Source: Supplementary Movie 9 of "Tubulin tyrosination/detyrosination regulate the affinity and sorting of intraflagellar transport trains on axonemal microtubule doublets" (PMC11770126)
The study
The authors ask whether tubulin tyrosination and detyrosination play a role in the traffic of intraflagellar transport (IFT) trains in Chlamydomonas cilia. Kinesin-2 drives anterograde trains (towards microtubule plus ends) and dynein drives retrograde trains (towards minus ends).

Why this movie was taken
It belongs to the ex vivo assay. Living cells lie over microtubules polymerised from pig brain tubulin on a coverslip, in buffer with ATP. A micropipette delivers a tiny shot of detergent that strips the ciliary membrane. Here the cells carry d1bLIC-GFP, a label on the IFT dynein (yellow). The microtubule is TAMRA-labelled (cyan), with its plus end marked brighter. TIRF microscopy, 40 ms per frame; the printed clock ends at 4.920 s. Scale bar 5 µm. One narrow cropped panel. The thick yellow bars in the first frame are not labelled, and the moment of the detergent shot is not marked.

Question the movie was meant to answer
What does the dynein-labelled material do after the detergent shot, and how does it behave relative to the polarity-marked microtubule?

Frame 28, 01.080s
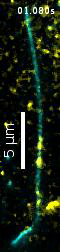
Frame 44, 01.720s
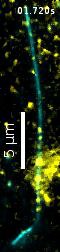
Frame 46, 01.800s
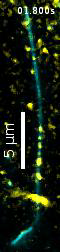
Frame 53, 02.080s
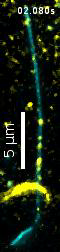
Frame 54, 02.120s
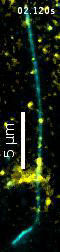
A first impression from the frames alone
All clear runs go toward the minus end; no plus-end-directed run is seen. Seen: the leading train, the walker nearer the plus end, the walker from under the lashing cilium and the short runs near the bend all move away from the bright segment. Established: in cilia, anterograde trains carry dynein as cargo, so this label should also mark kinesin-2-driven trains. Inference: anterograde trains may fail to bind this brain-tubulin lattice, may bind without walking and form the immobile puncta, may be inactivated by opening, or may switch to dynein. Sorting by lattice or motor state would bear directly on the study's question, but one microtubule and few runs cannot establish it.

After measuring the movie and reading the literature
Freed dynein-labelled trains walk only towards minus ends
In this one movie all 8 runs of dynein-labelled material released from cilia head for the microtubule's minus end, as the paper already reports for 94% of 180 such trains.

After demembranation, dynein-labelled material lands on the microtubule and moves one way: 8 of 8 runs leave the bright plus end, on one filament in one movie. The lead train covers 4.55 µm at 2.1 µm/s, then slows to 1.1; an early streak covers about 1.0 µm at 1.9 µm/s and halts; a second walker covers 2.3 µm at 2.2 µm/s; one creeps at 0.44 µm/s; four are short, one of them only 0.2 µm and weak. My first count, seven, missed the early streak.

The contrary signal is small. A signed line filter gives 84 plus against 1306 minus pixels, though most minus pixels lie in one cluster. Re-tracking the four most suspicious plus clusters shows static puncta, one punctum fading as a neighbour appears, jitter under the cilium, and a dim patch near the bend that does not steadily advance. The filter recovers 42 to 56 of 60 synthetic plus runs and finds the real one in Movie 8. A short run hidden under the lashing cilium, or in the first frames, is not excluded.

The cause cannot be tested here: there is one label, one filament and no second d1bLIC movie. The paper goes further. It prints this movie as Fig. S8B and reports 94% retrograde among 180 d1bLIC trains. At that rate none in eight is expected about 61% of the time. It asks whether anterograde trains fail to leave or fail to land. Fig. 4, measured with IFT46, shows wild-type anterograde trains mostly staying on the axoneme. Fig. 5 shows opposite lattice preferences in landing. So the reader's poor-binding option has support, but retention on the axoneme was missing from the list. General inactivation is unlikely, since IFT140 and IFT46 trains run plus-ward ex vivo. Puncta can be halted retrograde trains, as 72% of d1bLIC trains end stuck, but some may be anterograde. Speed does not settle the motor, because the two directions overlap ex vivo.

One loose thread is left. The text calls the bias consistent across strains, yet d1bLIC has 6% anterograde against 18% and 24% (p about 3e-5 and 2e-5 if trains are independent). A reviewer asked about this and the reply gave totals only. In living cilia dynein-1b rides anterograde trains as inactive cargo, so its loss on extraction is conceivable, but brightness or strain could do the same. Two-colour imaging of IFT-B with d1bLIC would decide. The finding itself is already in the source paper.

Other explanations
1. Anterograde trains bind without walking and form puncta. Untested; about 15% for some puncta. For: puncta exist, some with no visible run. Against: the early streak and several short runs end as static puncta, and 72% of d1bLIC trains end stuck.
2. Anterograde trains inactivated by opening. About 5% as a general cause: Movie 8 shows a long plus-end IFT140 run and ex vivo anterograde speeds match in vivo. Not excluded for a subset.
3. Switch to dynein on release. About 5%; no run reverses here, but a switch before landing would be invisible.
4. Dynein lost from, or dim on, plus-end trains, or dynein walking alone. About 15% as a contributor; see novel case.
5. Flow or drift. Rejected: fixed puncta stay put while walkers pass them at different speeds; the paper shows ejection does not displace microtubules (Fig. S6).
6. Polarity misread. Unlikely: Fig. S8B labels the bottom end plus.
7. A plus run hidden under the cilium. Not excluded.

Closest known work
Nearest: PMC11770126 (opened), the source paper: same movie, same direction count on 180 trains, plus release and landing tests. Left as new: nothing in the finding itself; only the unexplained strain difference.
PMC5662288 (opened, passages): in living Chlamydomonas, kinesin-II carries dynein-1b as inactive cargo on anterograde trains; retrograde to anterograde frequency about 1.15. Differs: intact cilia.
PMC12706001 (opened, passages): dynein-2 prefers the A-tubule (cryo-ET) and a tyrosinated lattice (simulation). Differs: no trains, no direction count.
PMC9879972 (opened, passages): simulated dynein-2 landing on modified microtubules; its effect is from polyglutamylation.
PMC11349379, PMC10191852: seen in search listings only.

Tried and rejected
First filter timed out. The rewritten filter left 84 plus pixels; re-tracking the four most suspicious clusters found no sustained plus run, with one dim patch (frames 23-30) the least certain. My earlier count of 7 runs was wrong by one and is corrected to 8. Drift, flow and repeated frames rejected. Inactivation as a general cause rejected by Movie 8. Searches found no direct test of dynein loss from anterograde trains on extraction; the search covers only titles and abstracts.

